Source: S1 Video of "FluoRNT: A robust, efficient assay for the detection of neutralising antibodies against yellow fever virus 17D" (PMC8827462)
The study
The authors develop a test for neutralising antibodies against yellow fever virus in human serum. It uses a variant of the vaccine strain YF-17D that carries the fluorescent protein Venus, read out by flow cytometry, and is compared with conventional neutralisation tests.

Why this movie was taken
To follow an infected culture over time. Vero cells (monkey kidney line) were infected with 3,000 focus forming units of YF-17D-Venus and, after 1 hour, overlaid with viscous methylcellulose medium, which is used to limit virus transport through the liquid. No serum treatment is mentioned for this movie. Yellow is Venus, made from the viral genome, so it reports infected cells. A faint grey background is also visible; the paper does not say what it is. Single panel. Stated interval 30 min, covering about 28 to 100 hours after infection; the clock at top left shows date and time of day, not time since infection. Scale bar 250 µm.

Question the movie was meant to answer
How do the number, brightness and spatial arrangement of Venus-positive cells behave over time under the overlay?

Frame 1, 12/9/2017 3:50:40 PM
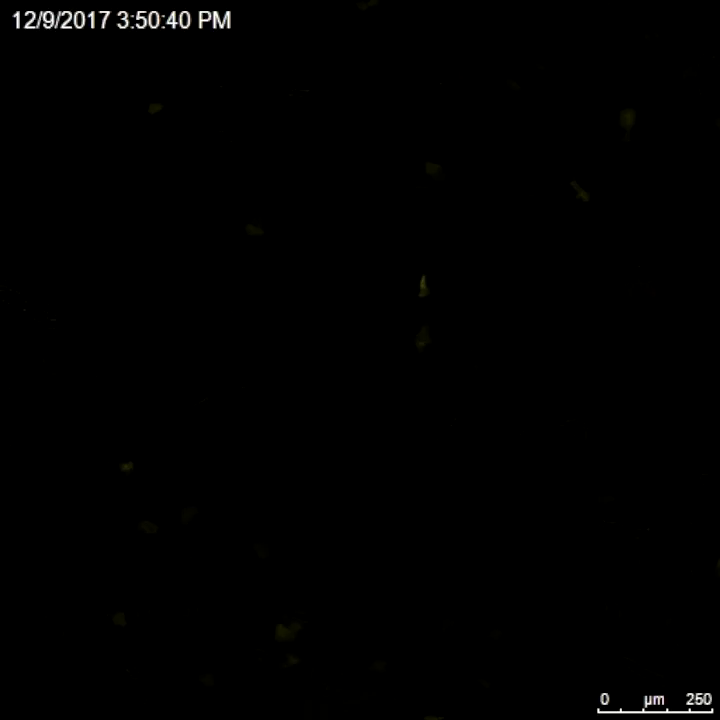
The system is a sheet of Vero cells in which yellow fever vaccine virus is replicating in a scattered minority of cells, most of them probably still in their first cycle. YF-17D is a positive-strand RNA virus: after endosomal fusion its genome is translated directly into a polyprotein, copied on remodelled ER membranes, and packaged into virions that leave by secretion. Venus is made from that same genome, so its brightness reports how much viral protein a cell has accumulated. Vero cells are known to lack the type I interferon gene cluster (PMC4263300), so infected cells cannot warn neighbours by that route. Methylcellulose should slow virions drifting through the medium, and the movie asks whether infection then grows as local foci around the first infected cells.

At about 28 hours, roughly two dozen Venus-positive cells lie mostly alone, often 100 µm or more apart, as expected if single particles from the inoculum seeded them at random. All are very dim, needing strong brightening, yet they differ in intensity, probably because entry and replication did not start in step. Several are angular or elongated, suggesting they are still attached. A few touch, which could mean early spread, division of an infected cell or chance. The dark areas presumably hold cells that are uninfected or still below detection.

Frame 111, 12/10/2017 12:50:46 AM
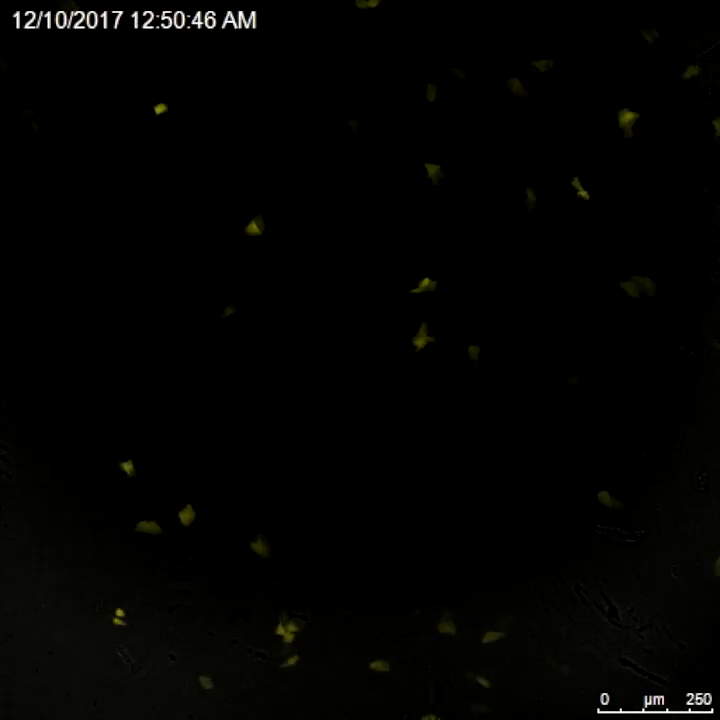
The infected cells are still in their first cycle, accumulating Venus as viral genomes are copied and translated. Over nine hours nearly every cell seen before brightens in place, including those that began faintest. Roughly 40 cells are now detectable, but the additions are mostly isolated and dim, and several match traces that were barely visible at 28 hours. They are probably late starters from the inoculum, though early secondary infection cannot be excluded.

No ring of positive neighbours has formed, even around the brightest cells. Progeny virus would have to be released, enter and express enough Venus to be seen, so this lag is expected and does not yet test the overlay.

Some infected cells probably still divide. At about 33 hours one in the bottom cluster rounds up, becomes two bright bodies within half an hour, and over the next two hours these flatten into two touching cells. Later an infected cell near the lower left compacts and becomes two small, bright, rounded bodies, probably daughters as well; fragmentation of a dying cell is the alternative. Division could therefore add positive cells without transmission. The patchy grey haze shifts independently of these cells, so it is not read as infection.

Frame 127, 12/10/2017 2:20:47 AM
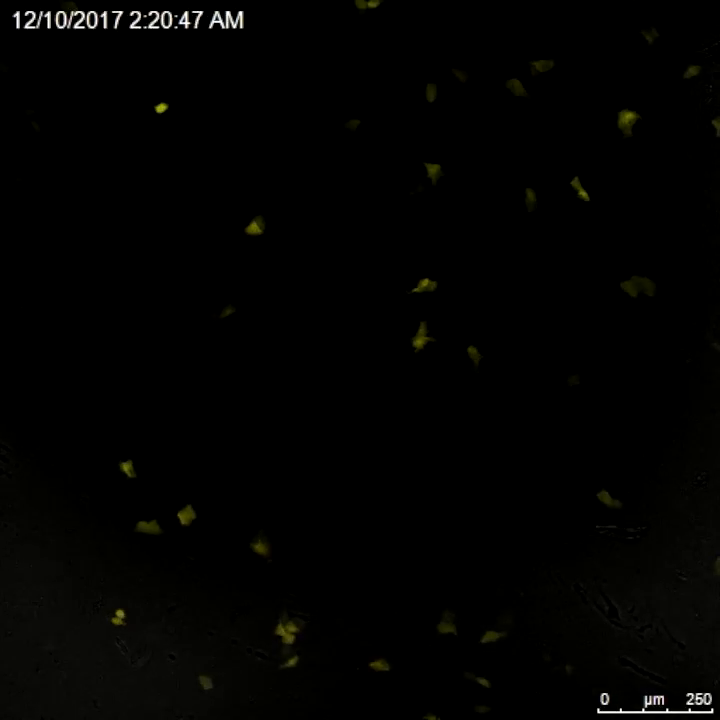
The infected cells are still accumulating Venus rather than visibly passing infection on, about 38 hours after infection. Over this hour and a half the clearest gains are in late starters: the dim cell left of centre and an isolated one in the right half brighten where they sit. A cell just beside the central bright pair also brightens and stretches out, so it can still remodel its shape while making viral protein.

One very faint spot appears and persists roughly 50 µm from a bright angular cell in the upper centre. It could be an early secondary infection, but a late starter or a cell fragment would look the same; only sustained brightening would make it a convincing infected neighbour. No cluster has grown around the other bright cells.

The two rounded bodies at lower left remain compact and touching. The pair in the bottom cluster needed about two hours to flatten, so an hour and a half of compactness does not yet separate daughters from a dying, fragmenting cell.

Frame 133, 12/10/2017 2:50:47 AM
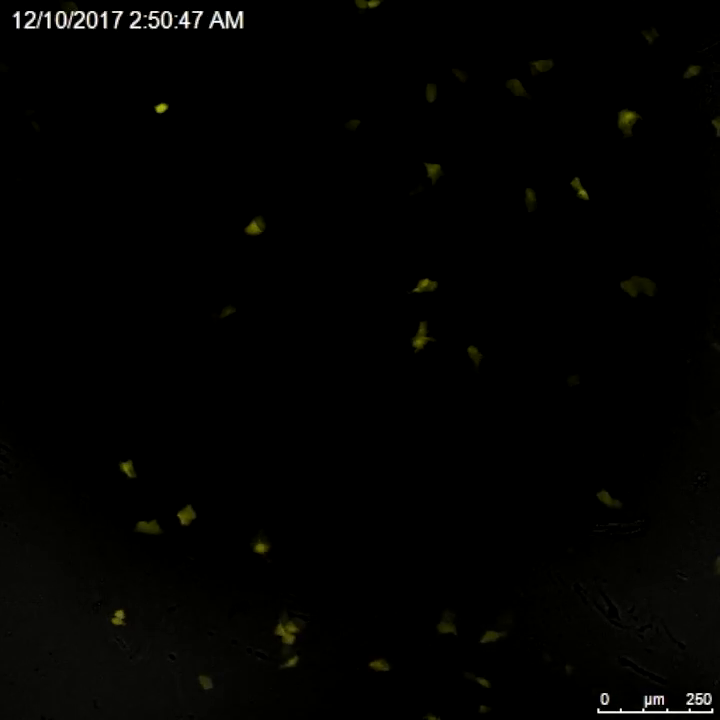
One infected cell is rounding up while the rest of the culture keeps accumulating Venus with no visible spread, at about 39 hours. This cell, between the bottom cluster and the angular pair at lower left, had diffuse signal and ragged edges. Within 30 minutes most of its Venus gathers into a compact, brighter body, with a faint fringe beside it. Drawing the same protein into a thicker, rounder cell would raise local brightness without new synthesis, so this is not evidence of faster replication. The fringe may be retraction fibres or a dim neighbour. Rounding this quick fits entry into mitosis, but also early virus-induced detachment or death; whether it splits and re-spreads, or stays compact, should separate them.

The two compact bodies at lower left remain paired, with slightly more irregular outlines but no clear re-spreading, so their origin stays open. The faint candidate neighbour in the upper centre persists without clear brightening, so it still does not demonstrate transmission.

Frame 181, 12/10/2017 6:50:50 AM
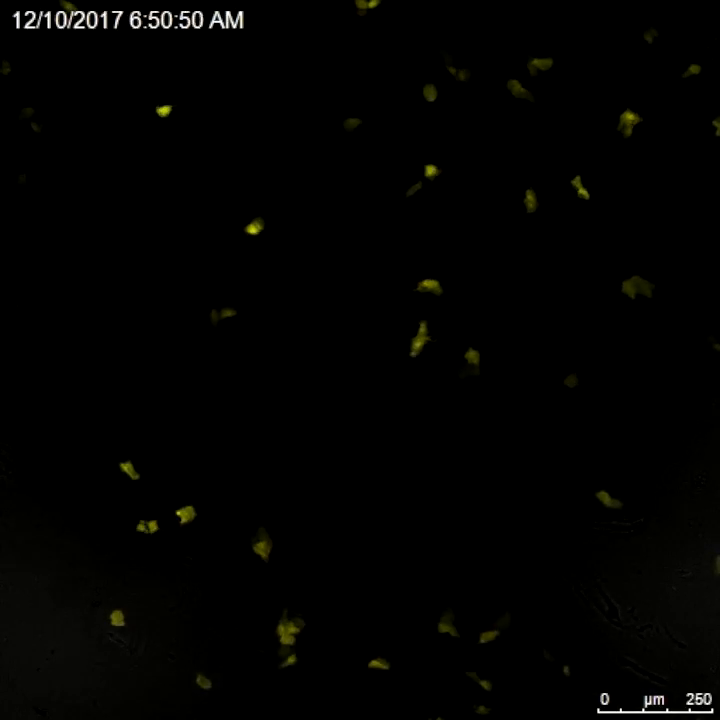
Infected cells now begin to have faint positive neighbours, the first pattern suggestive of local spread, at about 43 hours. The candidate beside the angular upper-centre cell brightens steadily into an elongated cell, so it is truly infected and not debris. Another faint cell appears beside the dim cell left of centre, but because that cell is itself young in Venus expression, two late starters are as likely as transmission. A third site emerges at about 42 hours, where two faint patches touch the cell right of centre. Most infected cells are still isolated, with no rings around the brightest.

Some infected cells probably still divide. The cell that rounded above the bottom cluster elongates, becomes two bright bodies and spreads again within about three hours, which argues against death, though two separate daughters are not resolved afterwards. One of the angular pair to its left contracts, then becomes two bright bodies separated by a gap. The older lower-left pair broadens into one flatter patch, which also fits survival better than fragmentation.

The angular upper-centre cell rounds only in the last hour; its fate is open.

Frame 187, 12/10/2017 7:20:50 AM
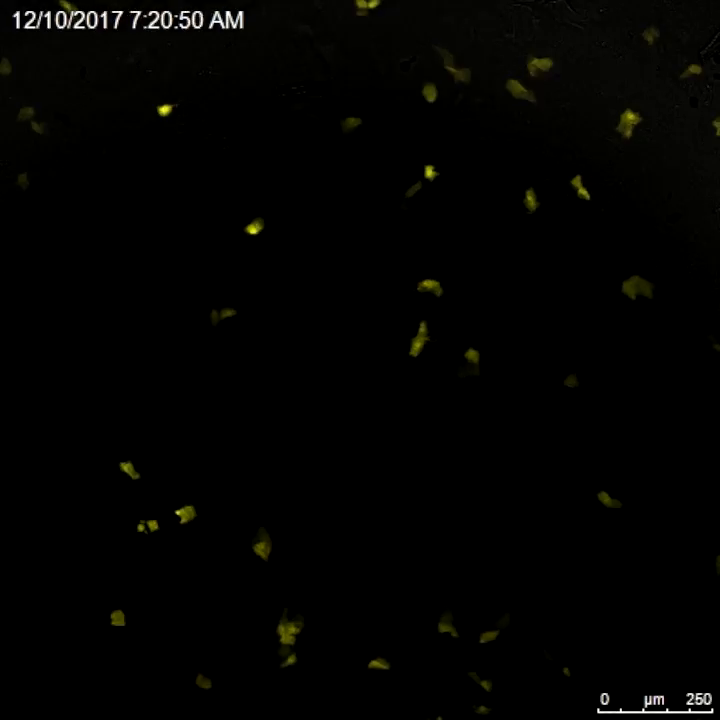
The infection does not visibly spread in this half hour, which is far shorter than a viral cycle: the same cells stay positive, and the only addition is a barely detectable trace at the far end of the elongated upper-centre companion. Cells near the top edge look brighter and some near the bottom dimmer, but the background haze has shifted the same way, so I do not read this as a change in Venus synthesis.

The changes are in cell shape. The angular upper-centre cell draws further into a compact, brighter, slightly notched body, so its Venus is probably being concentrated by contraction. It has not separated into two, and both mitosis and early death remain possible. Its faint elongated neighbour persists with at most a slight gain.

The two bodies formed from one of the lower-left angular pair are now clearly unequal, the smaller one with a speck beside it. Daughters usually share cytoplasm more evenly, so fragmentation of an injured cell is possible, but daughters that re-spread at different rates would look similar; their shape alone does not decide it.

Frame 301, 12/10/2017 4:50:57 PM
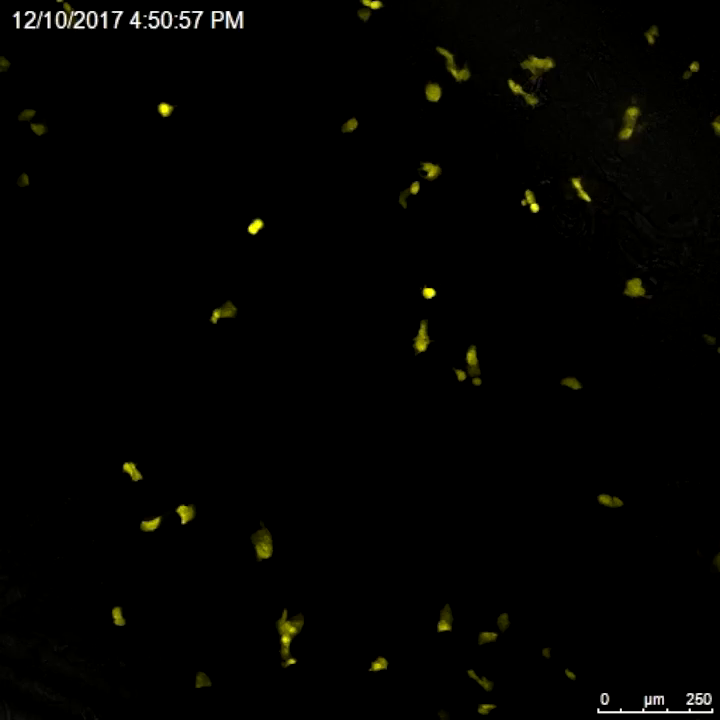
Infected cells keep accumulating Venus up to about 53 hours, while several round up or contract for reasons the movie does not report. Brightening is gradual and mostly in cells already positive, so viral protein synthesis still outpaces recruitment of new cells.

Spread remains small and local. The faint companions of the upper-centre angular cell and of the dim left-of-centre cell brighten, and a further one fills in beyond the first. Beside the cell right of centre one small positive body appears by about 46 hours; a second, at about 52 hours, is a faint neighbour contracting, not a new infection. Very faint signal also starts to fringe the upper-right cell and the narrow cell below it, too dim to separate yet from glare. Short-range transmission is plausible, but late starters, division or fragments are not excluded, and no clear ring has formed.

Shape changes are faster. One cell near the centre rounds into a compact, bright body within the last two hours; a large flat cell shrinks over a few hours. A cell near the top rounds, forms two bodies and re-spreads within about three and a half hours, as a dividing cell would. In the upper right, the dimmer lower cell of a touching pair contracts with small beads around it and leaves unequal compact bodies for hours, more like injury than mitosis.

The unequal lower-left pair re-spreads within about three hours into one continuous patch, and the angular upper-centre cell also re-spreads without clear division, so neither was dying at that time.

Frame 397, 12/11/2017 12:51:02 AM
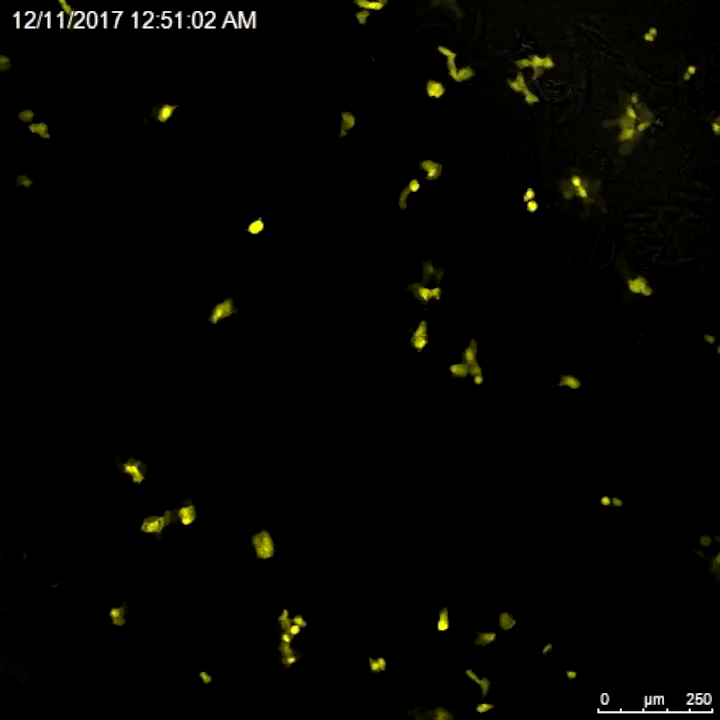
Infection is now passing locally from the first infected cells to their neighbours, at about 61 hours. Dim, cell-shaped Venus signals strengthen against the bright upper-right cell and the narrow cell below it from about 54 to 55 hours, and against the compact cell near the centre from about 57 hours. Fainter signal also fills the gap between the lower-left pair. Several dim neighbours rising together around a brighter source fit progeny virus reaching adjacent cells better than late starters; their lobed outlines argue against simple glare. The upper right has raised background, whereas the fully black areas may hide equally dim cells, so its lead need not be biological. Large dark areas show no bright cells, as expected if the overlay limits distant transport, though without an uncovered control this is not proof. Many bright cells, including the compact upper-left pair, show no rings.

Other infected cells contract. An isolated lower-right cell, already two-lobed at 55 hours, draws in to two small round bodies at about 59 hours, and the bottom cluster beads up, probably cytopathic injury, although the lower-right lobes may always have been two touching cells. A cell near the bottom left rounds into a ball, then splits into two bodies within four hours. The compact central cell re-spreads into two lobes within an hour, so it may have divided.

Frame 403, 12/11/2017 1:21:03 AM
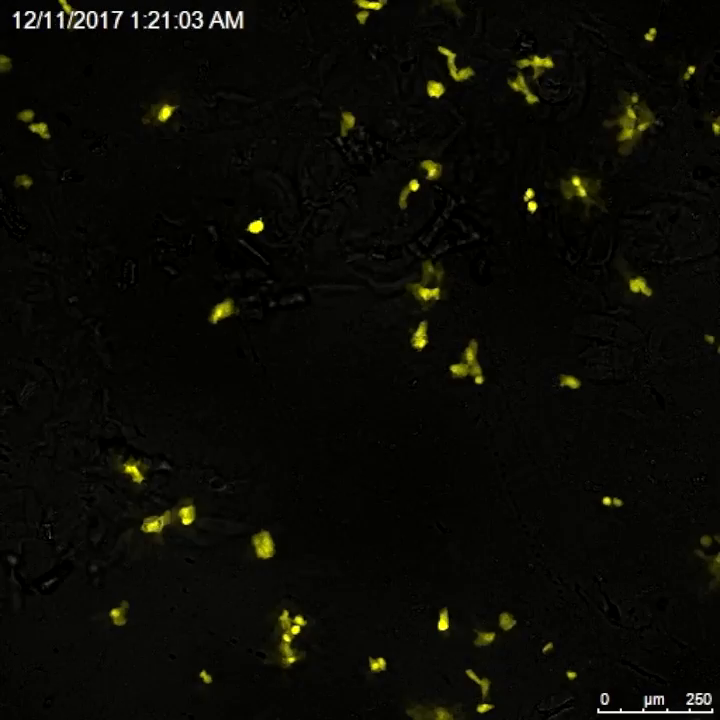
Infected cells are probably still building up virus in their nearest neighbours, but this half hour shows little new biology, at about 61.5 hours. No isolated infected cell clearly appears in the negative areas, and the bright cells stay where they were.

Dim Venus signal abruptly becomes easier to see beside the isolated bright upper-left cell, around the central and lower-left cells and along the bottom cluster: the area counted as positive at these sites grows by more than half. Because the background rises from black at just these sites at the same moment, while the upper-right foci, where it was already raised, hardly change, this is mostly existing faint infection becoming visible rather than thirty minutes of synthesis. Their cell-like outlines, and faint traces already present at several of them, support real dim neighbours, though glare may contribute.

Second-round infection was therefore probably already under way around many founders, and the upper right's apparent lead in spread partly reflects detection.

The two round bodies at lower right stay compact and separate, so division and death both remain open.

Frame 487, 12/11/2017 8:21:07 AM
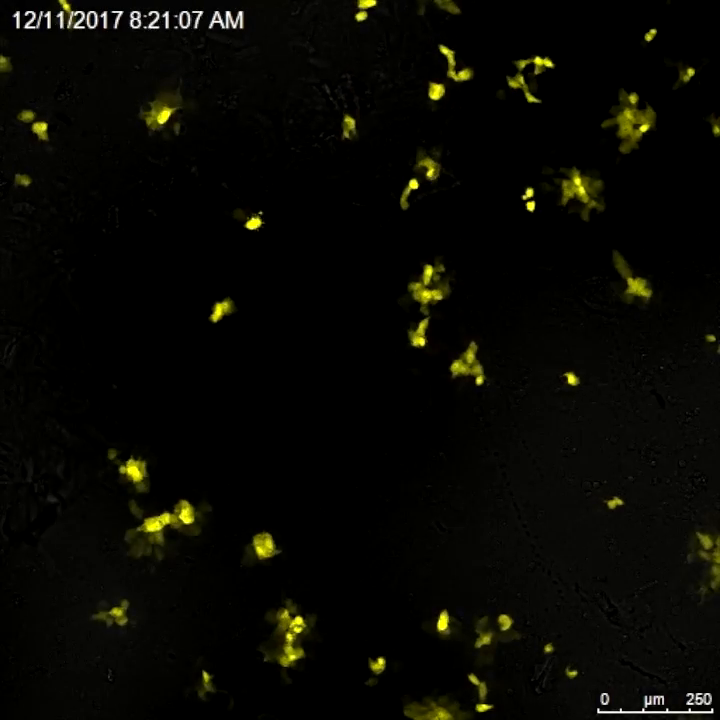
The infection is now growing as compact local foci, at about 68.5 hours: second-round cells touching the first infected cells are filling with Venus. Over these seven hours dim, lobed neighbours strengthen gradually around the isolated upper-left cell, the upper-right and central groups, the lower-left cells and the bottom cluster. An elongated cell beside the right-hand compact cell rises from a faint trace to clear signal, and the isolated cell left of centre gains a first dim companion while small specks gather around it. Background falls around several of these foci, so the gain is real, easing my earlier concern about detection.

Neighbours are mostly dimmer than the founders, as expected if they were infected a cycle later. The large central gap gains no positive cells, which fits virus passing mainly over one or two cell widths under the overlay. Spread is still uneven: the compact bodies in the upper right recruit almost none, perhaps because they stopped producing virus early.

The two round bodies at lower right come into contact within about two hours and then stay compact, together covering roughly 700 µm² throughout. They do not re-spread as daughter cells would, so injury becomes somewhat more plausible than division, without proof.

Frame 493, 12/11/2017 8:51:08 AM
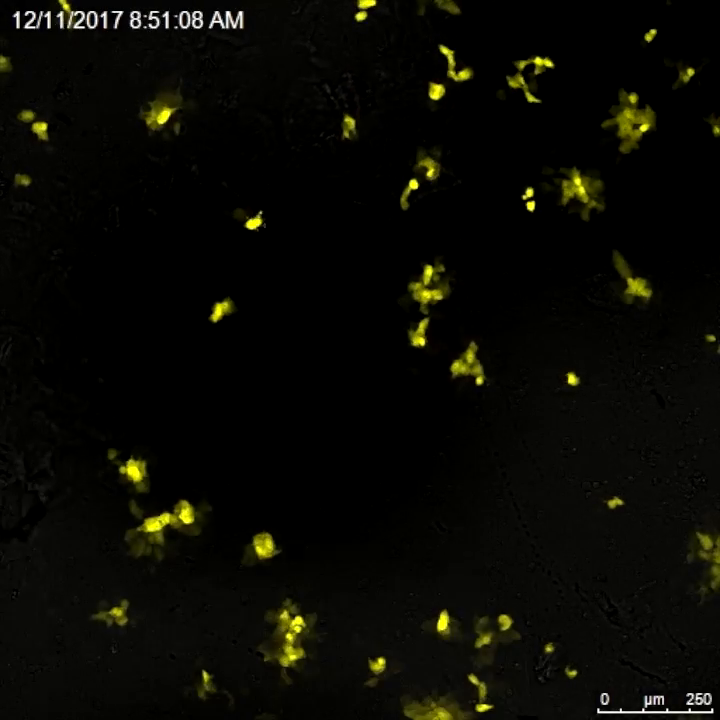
The foci do not measurably expand in this half hour, at about 69 hours: the same founders and dim neighbours stay positive, and the large central gap still recruits no cells. That is expected, because one viral cycle takes many hours, so a neighbour's Venus should rise only slightly in 30 minutes. Faint cells beside the bottom cluster and the other lower cells are easier to see, but the background rises there too, so I do not count this as new infection.

Single infected cells hardly change either. The bright cell left of centre keeps its size and brightness; the small specks around it were already there and merely shift, so they are probably membrane blebs or retraction remnants of a slowly injured cell rather than a new event. Its dim companion persists. The isolated cell right of centre goes on drawing in very slightly, which could be early cytopathic contraction, but ordinary rounding is not excluded. The lower-right patch stays compact and joined, with no further sign of its fate.

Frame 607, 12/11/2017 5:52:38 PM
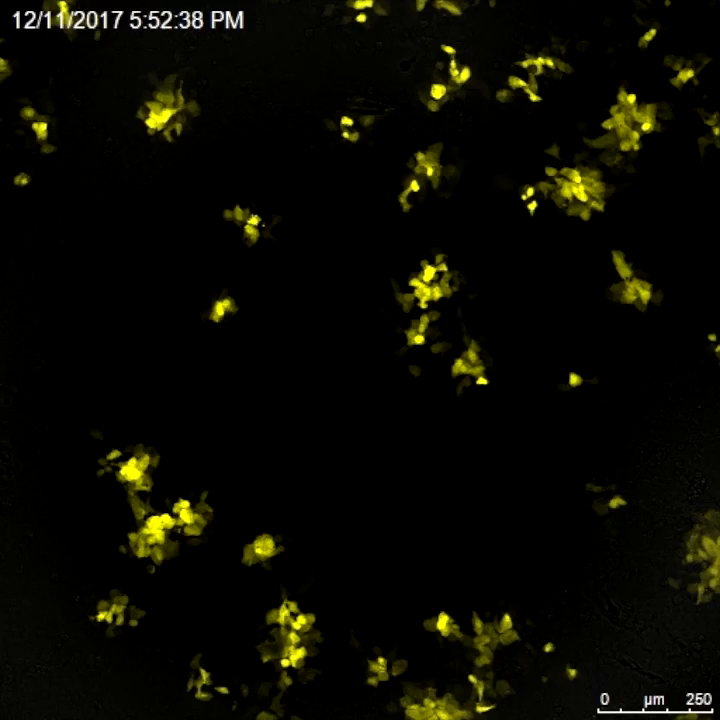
The infection is now amplifying through second- and probably third-round cells at about 78 hours. Around the upper-right, central, lower-left and bottom founders, neighbours that were dim fill with Venus over nine hours, and fainter cells appear outside them. Background falls near the bottom groups, so their gain is real. Founders that long seemed isolated also recruit: the first companion of the speckled cell left of centre brightens and others appear on its far sides, and faint ones appear beside the lower-right patch, so spread there was probably delayed rather than absent.

A few new cells lie several tens of micrometres from a focus, as between the two large upper-right foci and below the central group. Short diffusion through the overlay, an undetected intermediate cell or migration could explain them. Foci begin to join at lower left, yet the large central gap stays negative, so transmission remains local.

Most founders stay bright and in place, with no mass detachment. One near the top, already two-lobed at the start, resolves into two compact bodies, through division, fragmentation or the parting of two touching cells, and dim neighbours rise on either side. The upper-right compact bodies still lack a ring of their own.

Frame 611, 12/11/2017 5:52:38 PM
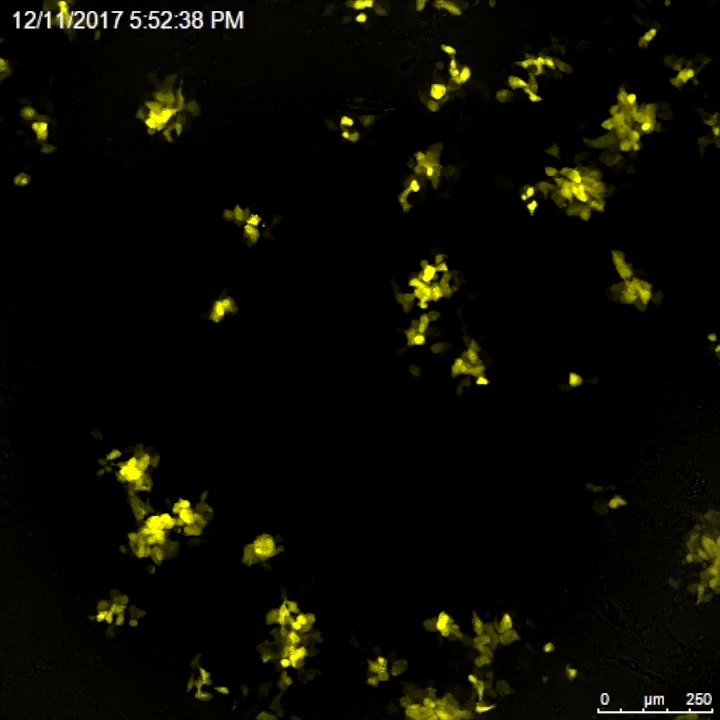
The infected culture shows no change here, because both frames carry the same clock time, about 78 hours after infection, and every Venus-positive cell has the same shape, place and brightness. No biological time separates them, so this is not a pause in replication or a halt in spread, and it says nothing about the rate of either.

The state described in the last note therefore stands: bright founders sit among dimmer, probably later-infected neighbours, and the large central gap holds no detectable infected cells. The faint cells flanking the speckled cell left of centre and those below the central group still need to brighten in later frames before they count firmly as new rounds of infection. The fate of the two compact bodies near the top also stays open.

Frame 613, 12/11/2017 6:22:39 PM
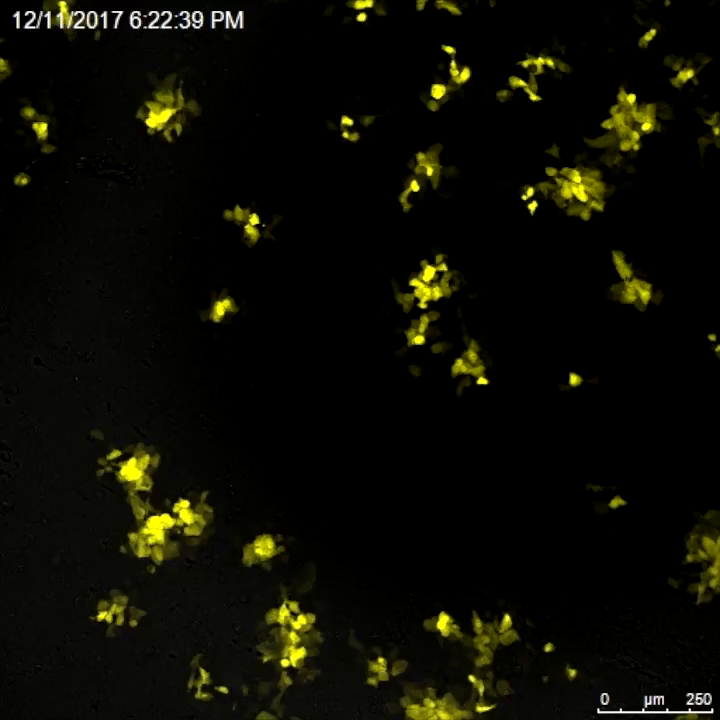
The foci show no measurable spread in this half hour, at about 78.5 hours. Founders and their dim neighbours keep their places and shapes, and the large central gap still recruits no positive cells. Virus is probably still being made and released inside the foci, but 30 minutes is too short for a newly entered genome to yield visible Venus.

The one apparent newcomer is a large, faint cell just above the elongated bottom-left cluster. A trace of it was already there, and the background rises across the lower left at the same moment, so this is probably a weakly infected cell crossing the detection limit. Its smooth, cell-sized outline favours a real cell over glare.

The reverse happens at lower right, where the background falls and the faint companions of the isolated patch become harder to see. My claim of recruitment there is therefore less secure until they brighten. The two compact bodies near the top stay separate, their origin unresolved.

